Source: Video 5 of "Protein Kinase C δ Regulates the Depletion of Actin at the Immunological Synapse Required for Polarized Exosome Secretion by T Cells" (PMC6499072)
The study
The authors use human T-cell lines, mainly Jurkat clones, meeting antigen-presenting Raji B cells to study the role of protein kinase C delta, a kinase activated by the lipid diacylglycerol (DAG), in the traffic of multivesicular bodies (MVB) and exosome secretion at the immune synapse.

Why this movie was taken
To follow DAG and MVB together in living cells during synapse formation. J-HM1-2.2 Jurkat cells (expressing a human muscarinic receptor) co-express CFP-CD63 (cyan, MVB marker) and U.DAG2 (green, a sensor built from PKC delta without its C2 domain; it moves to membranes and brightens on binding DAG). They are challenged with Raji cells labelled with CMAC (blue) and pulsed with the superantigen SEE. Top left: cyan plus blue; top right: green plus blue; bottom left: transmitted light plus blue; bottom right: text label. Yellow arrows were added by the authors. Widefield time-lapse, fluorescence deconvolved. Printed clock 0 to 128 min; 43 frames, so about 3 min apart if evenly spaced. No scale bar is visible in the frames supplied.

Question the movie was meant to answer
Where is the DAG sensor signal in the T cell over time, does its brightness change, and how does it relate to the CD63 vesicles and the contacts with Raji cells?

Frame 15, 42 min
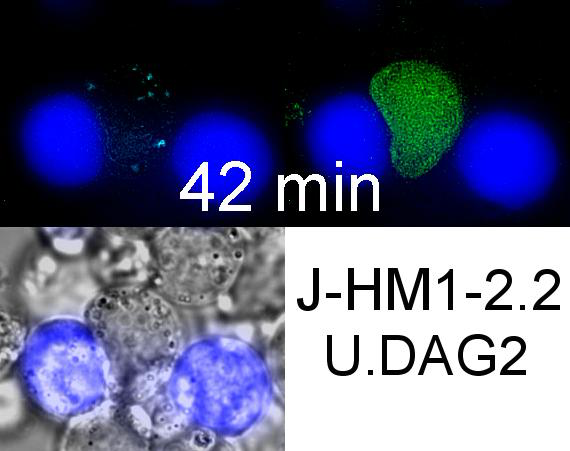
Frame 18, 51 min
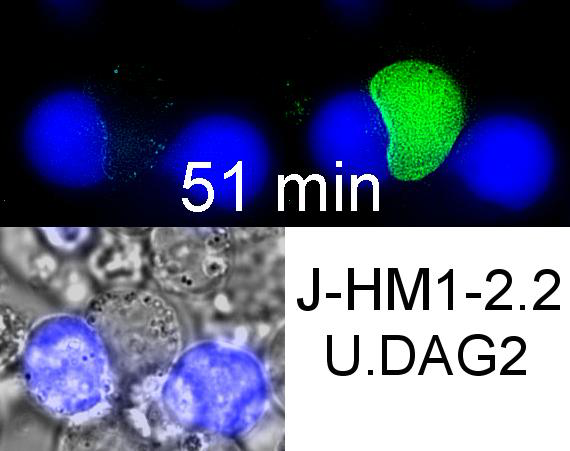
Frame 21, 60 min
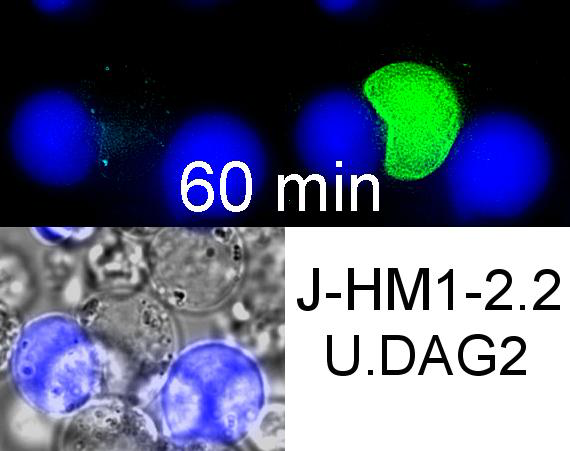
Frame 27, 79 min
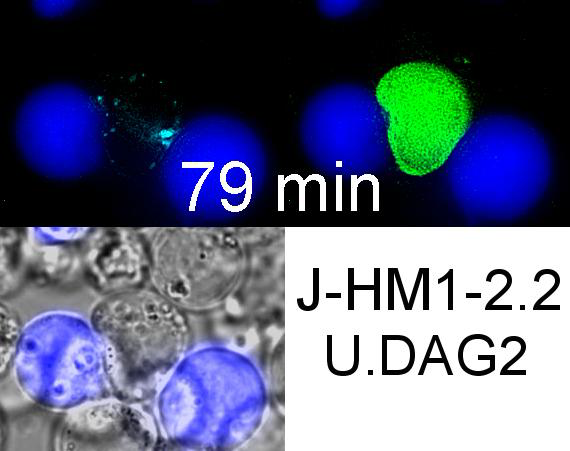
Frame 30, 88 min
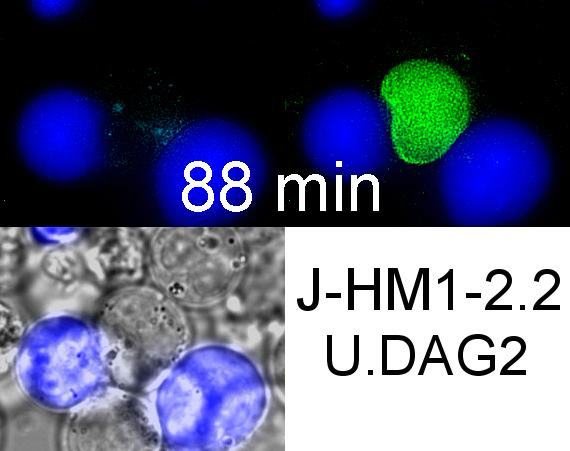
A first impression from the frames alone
The MVB pool crosses the cell within one frame interval and builds up toward the second partner. Seen: CD63 haze is densest behind the first contact at 64 min. By 67 min haze and puncta lie near the second Raji cell, and they form a dominant cluster there by 79 min while the cell still touches the first partner. Known: centrosomes in other T cells can swing between two engaged targets, and MVBs follow the centrosome. Inference: a T cell may re-aim its secretory MVBs at a new partner without leaving the old one. Whole-cell rotation or a focus change could look similar.

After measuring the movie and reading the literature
T cell shifts vesicles toward a second partner
In one filmed T cell lying between two B cells, the main pool of CD63-marked vesicles moved from beside the first partner to beside the second within about three minutes and stayed on that side for most of the next 50 minutes; what caused it was not tested.

This is one switch in one cell. The tests that would show its cause (centrosome and nuclear markers, 3D imaging, second partners without superantigen, dynein block) cannot be run on this movie.

A T cell lies between two superantigen-pulsed Raji cells. Its CD63 signal has scattered cortical puncta and a diffuse cloud in the cytoplasm facing the partners. The cloud resembles a vesicle pool around the centrosome, but that identity is inferred.

At 54-64 min the cloud lies against the left partner. At 67 min it lies near the right. Its peak moves about 46 pixels, near 5 micrometres, and the right share of near-contact signal rises from 0.19 to 0.75, the largest such step of the movie. Left loss and right gain are similar. The right share is above one half in 2 of 22 frames before the swing and at least 0.75 in 16 of 17 frames from 67 to 115 min. The observation is confirmed, with limits: right-flank puncta were already there at 48-64 min, weaker excursions came at 30 and 45-48 min, bright upper-left puncta make larger peak jumps at 73-79 min, and after about 110 min the pool draws back from the second partner.

In-plane rotation is unlikely: outline and transmitted texture barely turn, and the test recovers an imposed 32-degree turn, although the real match is weak. Tilt in depth was not testable. A focus change is the strongest rival, because the series has focus and brightness steps. But the swing is not at one, green brightness is nearly constant across it, and the new side survives later jumps. Bleed-through fails: green does not move with cyan.

The best explanation is relocation of the pool inside the cell. That the second partner attracted it is plausible, not shown; wandering fits too. 'Without leaving the old one' is only partly supported. The cells look adjacent through about 80 min, but the left contact measure drops from 498 to 111 pixels at the swing, rebounds to 531 at 76 min, reaches zero at 97-103 min and returns at 112-118 min. I therefore give no release time.

In the passages, figures and supplements I read, the source paper does not report this: Figure 5C stops at 12 min and Supplementary Figure 6 shows no CD63. The nearest paper opened states that the killing apparatus of killer T cells can oscillate between two engaged targets, and models it. What remains is the CD63 compartment, in a Jurkat cell, changing side once and lastingly. None of three CD63 movies repeats it, and none is a fair test. I rate it a new case of a known kind.

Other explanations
1. Cell or nuclear rotation, including out-of-plane tilt (about 10%). Against: in-plane outline and texture do not turn, upper-left lobe stays against the left Raji. For: weak texture match, and tilt in depth was not testable.
2. Focus change exposing a right cluster already present (about 12%). For: the series has recurring brightness or focus steps, shared by all four synapse traces in Suppl. Fig. 6; right puncta were present; 2D only. Against: no frame jump at 22 to 23 (difference 3.58, against 8.82 at 20 to 21); green mean changes only 192 to 183, the marked dip being at 70 min; left loss pairs with right gain; the new side survives later jumps.
3. Bleed-through of U.DAG2 (about 1%). Against: green does not move with cyan. For: their pixel correlation rises a little at the swing, 0.28 to 0.39.
4. Fading at left plus separate recruitment at right, with no transfer (about 5%). Single vesicles cannot be followed at 3 min.
Within the best explanation, spontaneous wandering rather than a response to partner 2 is open: earlier excursions occurred and a two-target model oscillates without a new cue.

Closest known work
Nearest opened: PMC2603019 (passages), a mechanical model of killer T cells. It states that the killing apparatus can repeatedly oscillate between two simultaneously engaged targets, citing Kuhn and Poenie 2002, and tests cortical pulling. Same: re-aiming between two engaged partners. Differs: killer cells, centrosome and killing apparatus. Left as new: the CD63 compartment, a Jurkat cell, and one lasting change of side, in one cell.
PMC5897431 (passages opened): helper synapses are long-lived, but sequential contacts with several presenting cells 'may' occur; no such switch in the passages read.
PMC3459186 (passages opened): with two contacts the MTOC aims at the cell with agonist peptide-MHC rather than the one with ICAM-1 only; no switch in time in the passages read.
PMC7177964 (opened): only reference-list hits for the terms searched.
PMC11527432 and PMC6608937: seen as search results only.
From memory, untested: Depoil 2005 (helper T cells re-aiming between presenting cells) and Wiedemann 2006 (killer cells with multiple targets); either could reduce the novelty further.

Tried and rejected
The claim that the T cell released partner 1 about 30 min after the swing is withdrawn: the left contact measure falls at the swing itself, rebounds at 76 min and again at 112-118 min. First zone script failed (library version), rewritten. A square-window rotation fit gave unstable angles and low correlation, including for the left Raji in several steps; replaced by a circular high-pass test with a positive control. Peak jumps alone are not diagnostic: single-partner movies, unmasked, reach 64 and 121 px. A link to the U.DAG2 surge at 51-64 min was dropped: all four synapse traces in Suppl. Fig. 6 rise and dip together, suggesting a shared imaging cause. Puncta tracking was too sparse to use.

